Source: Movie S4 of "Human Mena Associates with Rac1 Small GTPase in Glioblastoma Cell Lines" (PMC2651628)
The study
The authors work with cultured human glioblastoma cells, mainly the U251MG line. They study human Mena (hMena), an Ena/VASP family protein involved in actin assembly, and its relation to the small GTPase Rac1. They use siRNA against hMena, fluorescence imaging and biochemical assays to test what hMena does in cell shape and at the cell edge.

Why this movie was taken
It is the hMena siRNA half of a pair; Movie S3 shows U251MG cells given control siRNA. The caption does not say which of the two hMena siRNAs was used. Living cells were plated on a glass-bottom dish. The image is greyscale transmitted light with no fluorescent marker; the exact contrast method is not stated. There is one panel and no printed clock. The caption says one image every 30 s for 20 min, but the file has only 20 frames, so the true interval between frames is uncertain. Scale bar 10 µm.

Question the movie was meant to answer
What are the shape, spread area and edge behaviour of a U251MG cell treated with hMena siRNA, and do they differ from those of control cells?

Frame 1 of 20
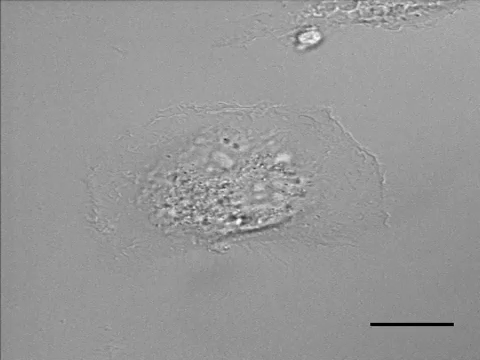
A U251MG glioblastoma cell lies spread on glass, and its outline depends on a balance at the edge: actin filaments growing against the membrane push it outward, while adhesions hold it down and actomyosin and membrane tension pull it back. In other cells, Rac1 drives branched actin assembly through WAVE and Arp2/3, and Ena/VASP proteins such as hMena work at filament barbed ends, speeding elongation and delaying capping. The siRNA should lower hMena, so the movie tests whether this cell can still spread and run its edge normally, although neither protein level nor Rac1 activity is visible here.

The cell is already well spread, about 35 µm by 18 µm. Vesicles and other organelles crowd the thicker central cytoplasm, which is surrounded by a broad, thin, nearly organelle-free lamella. On one flank the lamella ends in a smooth, arched margin with a narrow ridge, probably a slightly thickened or lifted edge. Elsewhere the border is faint and finely wrinkled, and no long filopodia stand out. The dark band beside the cell body may be a membrane fold or a thick cytoplasmic border. A single frame cannot show whether any edge is advancing, ruffling or withdrawing, and the effect of siRNA needs the control movie for comparison.

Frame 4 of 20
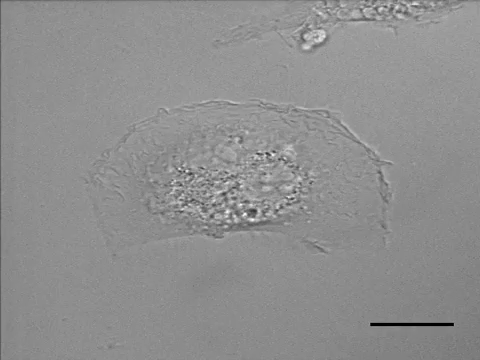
The cell is showing a front-rear difference: its convex margin ruffles and creeps outward while the opposite margin is drawn into a smooth, inward arc. Along the convex side, the faint wrinkles join into a nearly continuous ridge, doubled in places, with small peaks that change position from frame to frame. The edge gains only about a micrometre or less, so much of the actin growth there is probably lifting and folding membrane rather than gaining ground on firm adhesions. A focus shift may exaggerate how sharp the ridge looks.

On the concave side, fine fibres seen earlier outside the border, probably retraction fibres, fade as the border withdraws by roughly 1.5–2 µm, more than the convex side gains. It now hangs between two corners. That shape suggests adhesions holding the corners while contractile tension pulls the span between them. A short dark fold has also appeared near one corner.

So this siRNA-treated cell still ruffles and stays broadly spread, though residual hMena or other Ena/VASP proteins could contribute.

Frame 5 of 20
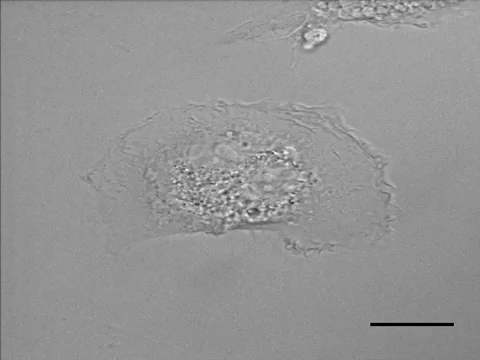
The cell's edge actin is reorganising within a single frame interval, and protrusive activity now also appears on part of the concave side. Near one corner, the short dark fold has given way to a crinkled ruffle about 7 µm long, probably from a local burst of actin assembly beneath poorly anchored membrane. The earlier front-rear split was therefore too simple: this stretch ruffles, while the smooth arc beneath the cell body keeps creeping inward, by about 0.1 µm next to the ruffle and nearly 0.4 µm toward the other corner, as expected if tension is slowly drawing it in.

Along the convex margin, the near-continuous ridge has broken into shorter, staggered folds, some 1–3 µm inside the border. In other cells, unattached lamellipodia fold back and are carried inward by retrograde actin flow; that probably happens here, although one interval cannot trace individual folds. The adjoining flank becomes scalloped and gains at most about a micrometre, while the arch's crest gains almost nothing. Ruffling thus remains vigorous after hMena siRNA, with little net spreading.

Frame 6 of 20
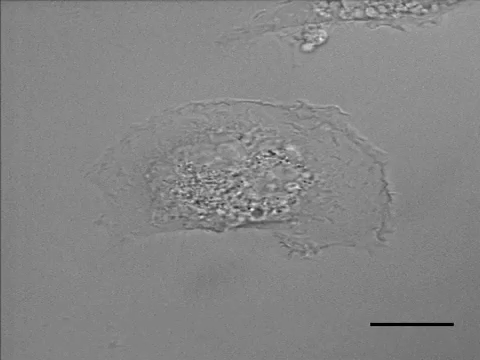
The cell's convex edge is rebuilding its ruffle, which suggests that actin folding there works in repeated rounds. Along the crest, the staggered folds of the last frame are replaced by a smoother, nearly continuous ridge at the border, while the folds inside the neighbouring shoulder become fewer and fainter. Probably a new round of actin assembly lifts the margin as older folds flatten or move inward, but the interval is too long to follow single folds. The crest gains well under a micrometre, so this renewal again adds little area.

On the adjoining flank, the scallops give way to a straighter ridge with short points, now reaching toward the lower corner. The ruffle on the concave side persists and becomes more branched, so it outlasts one interval. The smooth arc beside it stays intact but creeps in again, by up to about half a micrometre on the side nearer the far tip, so tension is slowly winning there. At the far tip the sharp fold fades; local ruffling may have subsided, though a small focus shift could also explain this.

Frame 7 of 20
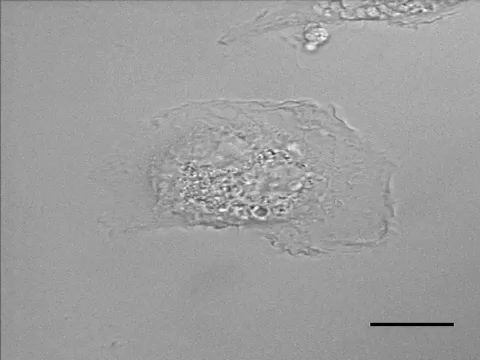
The cell is linking its separate ruffles on one side while its far end begins to withdraw. Around the lower corner, the flank's ridge now curves into the concave side and almost meets the crinkled ruffle there, whose scattered branches have merged into a continuous wavy margin. Actin assembly has probably spread along the edge between the two sites, although the corner itself hardly advances. The crest ridge doubles again, fitting the repeated folding proposed earlier, whereas the ridge on the shoulder becomes patchy.

At the opposite end, the convex ridge now stops in a small hook short of the tip, the lamella beyond it is very faint, and the thicker cytoplasm lies up to about a micrometre further inward. The far corner of the concave arc, which had reached well below the cell body, is drawn in by roughly 2 µm, so the arc flattens; its span near that corner creeps in about 0.6 µm, faster than before, while the part beside the ruffle hardly moves. Contractile tension is probably loosening that corner's adhesions. A focus change may affect how faint the lamella looks but would not shift the border this way.

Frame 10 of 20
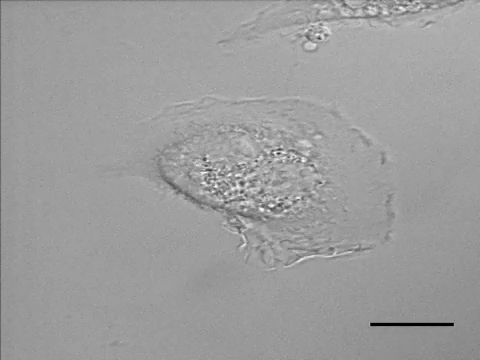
The cell has pulled in its rear: the corner that anchored the concave arc lets go, probably because actomyosin tension overcame its adhesions. The arc creeps in by about half a micrometre for one more frame, then gives way abruptly and continues inward in the following interval. The border ends about 3 µm further in beneath the cell body and about 5 µm nearer the lost corner, as a smooth, thick rim, leaving short spikes that are probably retraction fibres. One faint tail remains; it runs out toward the old far tip rather than the lost corner, so the tip is probably still attached. The organelle mass follows by roughly 1–2 µm toward the broad lamella, so this is more than a focus change.

Next to the withdrawn arc, the crinkled ruffle spreads several micrometres along the border and branches into finger-like folds, while its outer margin advances 1–2 µm. Released membrane and lower local tension may favour this, although ruffling there began before the release. The crest gains at most about half a micrometre, and the flank ridge breaks into segments without advancing.

The convex ridge first lengthened past the small hook, so withdrawal centred on the concave corner, not the whole far tip.

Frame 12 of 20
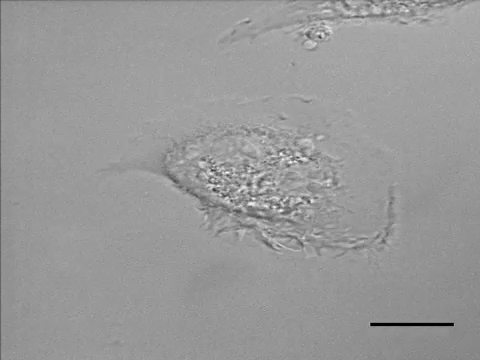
The cell is shifting its ruffling along the trailing side while losing the ground gained there. The branched ruffle's outer margin, which had advanced 1–2 µm, falls back by about 2 µm, mostly in the first interval, so that protrusion was probably poorly anchored. Meanwhile short, bristly folds spread roughly 3 µm toward the tail, onto border that was a smooth rim after the arc withdrew. Slack membrane left by that release may be easier for actin to fold, though a spreading local signal could do the same.

At the lower corner, the flank's broken ridge rejoins into one fold curving around to the trailing side. The crest and shoulder ridges fade, but a faint crest line stays where it was, so folds probably flattened rather than the lamella retracting; defocus may contribute. At the rear, the body narrows into a clearer tapered tail, whose tip stays put while the rim creeps forward by about half a micrometre, suggesting it remains tethered under tension.

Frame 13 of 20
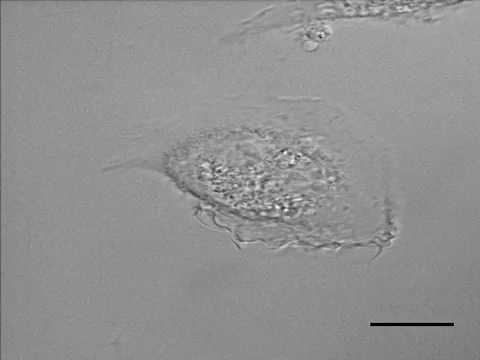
The cell is turning the tangled ruffle on its trailing side into a more orderly, sheet-like margin. The bristly and branched folds of the last frame are largely replaced by one thin, wavy edge line running from near the tail side to the lower corner, with a thin, wrinkled sheet between it and the thick rim. Actin assembly has probably become more even along this border while older folds flattened, although membrane settling back onto the glass would look similar. The margin gains no clear ground, so this is reorganisation rather than spreading.

A few spikes project from the line, one at the lower corner about 2 µm long; they could be short protrusions or retraction fibres. The flank ridge breaks up and shortens toward that corner. The crest line stays in place, supporting the earlier view that this lamella has not retracted. The tail looks straighter and sharper, partly from focus perhaps, but its tip still holds.

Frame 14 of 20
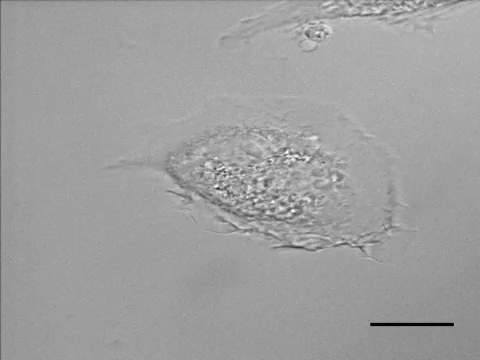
The cell loses the continuous margin it had just formed along its trailing side, so that sheet was probably weakly anchored. Its edge line breaks into overlapping folds, and the half nearer the tail falls back by roughly 1–1.5 µm toward the thick rim, leaving thin strands outside that are probably retraction fibres. The rim itself barely moves, so the loss is confined to the thin sheet. Nearer the lower corner, the margin keeps its ground, but curved folds crowd just inside it, as expected if membrane is buckling or folding inward. The more even edge in the last note was therefore a brief phase of ruffling.

At the lower corner, the ridge now slants across to the flank, with two spikes of about 2–3 µm beyond it; strands left by withdrawal and new protrusions both remain possible. The convex border is now traceable as a faint, smooth line around crest and shoulder, helped by focus, with the crest essentially unmoved. This lamella stays spread while ruffling and withdrawal continue elsewhere.

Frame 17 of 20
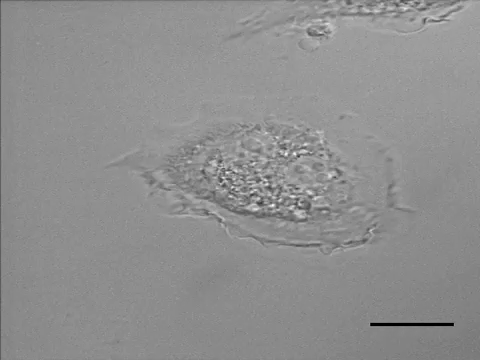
The cell is reclaiming the trailing border it lost at the last release, pushing a ruffling sheet back toward the tail. Bristly folds appear there first, join into a dark, wavy ruffle, and end as a broader frilled margin about 2–3 µm beyond the earlier border. The organelle mass barely shifts, so actin-driven extension of thin cytoplasm explains this better than movement of the whole body. The tail's base also widens into a small web while its tip stays put, though focus may exaggerate this.

Further along, overlapping folds and a brief rounded loop give way to one smooth margin that gains almost no ground. Membrane has probably flattened or been drawn inward, repeating the earlier ruffle-to-sheet cycle.

At the lower corner, a thin rounded lobe appears between the spikes and vanishes within one frame; it could be a bleb or an unanchored lamellipodium. The edge fold then ends about 2 µm further in, suggesting local withdrawal, while the crest stays put.

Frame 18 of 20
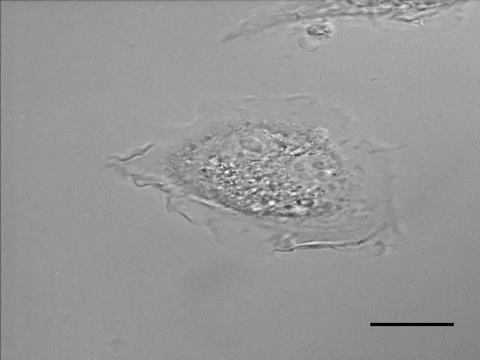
The cell abruptly loses the middle of its trailing sheet while folding resumes at both ends, so the smooth margin in the last note was again short-lived. Between the tail side and mid-border, that edge line disappears and the clearest boundary is now the thick rim, about 2–3 µm further in. Thin strands remain outside, probably retraction fibres, which favours weakly held membrane pulling back over simple flattening, although a faint flat sheet could escape detection. The rim and organelle mass barely move.

Toward the lower corner, the surviving margin holds as a smooth, sharp ridge ending in a small fold where the lost stretch began. Its other end reaches about 2 µm further toward the corner, recovering ground lost there, while the flank ridge fades.

The tail now carries wavy folds along both sides of its widened base, so actin-driven ruffling has probably spread onto it, yet its tip stays put. Short ridges return along the crest without clear advance; a focus shift may help reveal them.

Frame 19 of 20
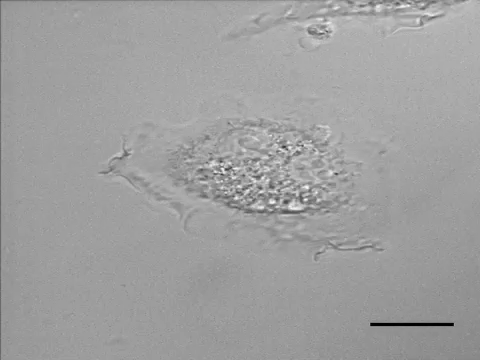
The cell turns its tail end into a broader, ruffling web, so this rear is no longer just a tethered tail. The fold on the tail's convex side shifts about 3 µm toward the tip and bends across it, with faint thin cytoplasm now behind it. Actin assembly has probably spread this sheet around the tip, which gains no more than about half a micrometre.

On the trailing side, the tail's folds smooth out and the web narrows to a point where strands stood outside the rim. A thin sheet has probably refilled between these strands, partly reversing the last loss, although a focus shift that softens the rim may reveal it too. The organelle mass moves under half a micrometre.

Toward the lower corner, the long ridge loses about 5 µm at its mid-border end, which kinks outward, and its flank extension fades. Patchy folds lie just inside, suggesting collapse or inward folding. The crest ridges fade, too, perhaps through defocus.

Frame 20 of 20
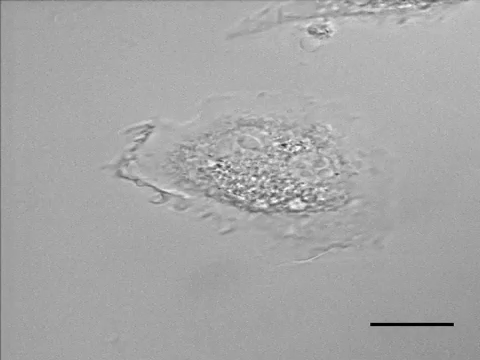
The cell folds its tail web inward and moves ruffling along its convex side, so the newly spread web was probably weakly anchored. The fold around the tip now lies about 1.5–2 µm nearer the body, with a faint strand left at the old tip, while a stack of oblique folds runs 3–4 µm toward the crest. Local actin assembly with inward flow would explain both.

On the trailing side, the web's pointed margin gives way to a straight, sharp ridge 2–4 µm further in, with curled folds and short fragments outside it. Membrane has probably buckled or peeled back, undoing the last refill, although a faint sheet may remain beyond the ridge.

Near the lower corner, the kinked ridge becomes smooth and reaches about 4 µm back toward mid-border, while its corner end fades. The crest and organelle mass hold position. To the end, this siRNA-treated cell ruffles vigorously with little lasting spread; whether that reflects hMena loss needs the control.

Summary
Actin assembly pushes and folds this glioblastoma cell's thin edge, while adhesions hold it and tension pulls it back. At the caption's 30 s interval, 20 frames cover about 10 min. If they span the full 20 min, intervals are nearer 1 min, so frame numbers are safer than times. In frames 1–7 the convex margin ruffles repeatedly and creeps outward by about a micrometre, while the opposite, concave side is drawn in steadily, by 3 µm or more toward the far corner, probably by contractile tension. That corner starts to yield by frame 7; by frame 10 the arc has jumped in by another 3–5 µm, leaving a tail still tethered near the old far tip. From frames 10 to 20 ruffling is strongest along the trailing side, where sheets extend and are largely lost (frames 12, 14, 18 and 20). The tail broadens into a ruffling web by frame 19, then folds inward. Meanwhile the crest advances slowly and keeps its ground, about 1–1.5 µm over the whole movie. The organelle mass shifts roughly 4–5 µm toward the broad lamella, well ahead of this margin's advance.

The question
Partly. The hMena siRNA-treated cell starts flat and well spread, about 36 by 18 µm and roughly 500 µm², with a broad lamella. It becomes tapered at one end (frame 12) yet keeps a similar overall length to frame 20, after losing perhaps a fifth of its area on the concave side. Its edge ruffles vigorously (frames 6, 12, 17 and 20), but apart from the slow crest most protrusions fold or withdraw. No long filopodia dominate; short spikes could be protrusions or retraction fibres.

The control cells of Movie S3 look different: several touching cells, each very roughly 100–130 µm² at the same bar scale, with small frilled ruffles confined mainly to narrow corners between smooth concave edges, and bodies that hardly move. The siRNA cell is thus larger and flatter, with ruffling along much more of its edge, and its body travels further. But this is one isolated cell against a crowded group, so it is a difference between two fields, not a proven effect of hMena loss; that needs more cells, confirmed knockdown and edge measurements. Faint margins and focus changes also limit area estimates.

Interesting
Ruffling becomes strongest on the trailing side around the corner's release (frames 7–12). Lower tension or slack membrane may favour folding, although ruffling began there by frame 5, while the neighbouring arc was still creeping in. I am fairly sure of the shift, unsure of the cause. Laser-cutting one adhesion while imaging membrane tension and a Rac1 sensor would test it.

Trailing sheets repeatedly form and fail (frames 13–14, 17–18 and 19–20), perhaps because new adhesions do not mature before contraction or inward actin flow removes the sheet. In melanoma cells lacking all three Ena/VASP proteins, lamellipodia advance about 35% more slowly but last about as long (PMC7239657), so short-lived sheets are not an obvious result of hMena loss. I am confident of the turnover, but not of a regular rhythm or a link to hMena. Faster imaging of paxillin and actin, with control, knockdown and siRNA-resistant hMena rescue cells, could separate these.

Clear rounded bodies lie among the organelles (frames 1, 17 and 20). Several sit together in a granule-poor oval that resembles the nuclei of the control cells, so they may be nucleoli; others might be vacuoles or macropinosomes closed from ruffles, but I saw none form. Confidence is low; fluorescent dextran uptake with a nuclear stain would test this.

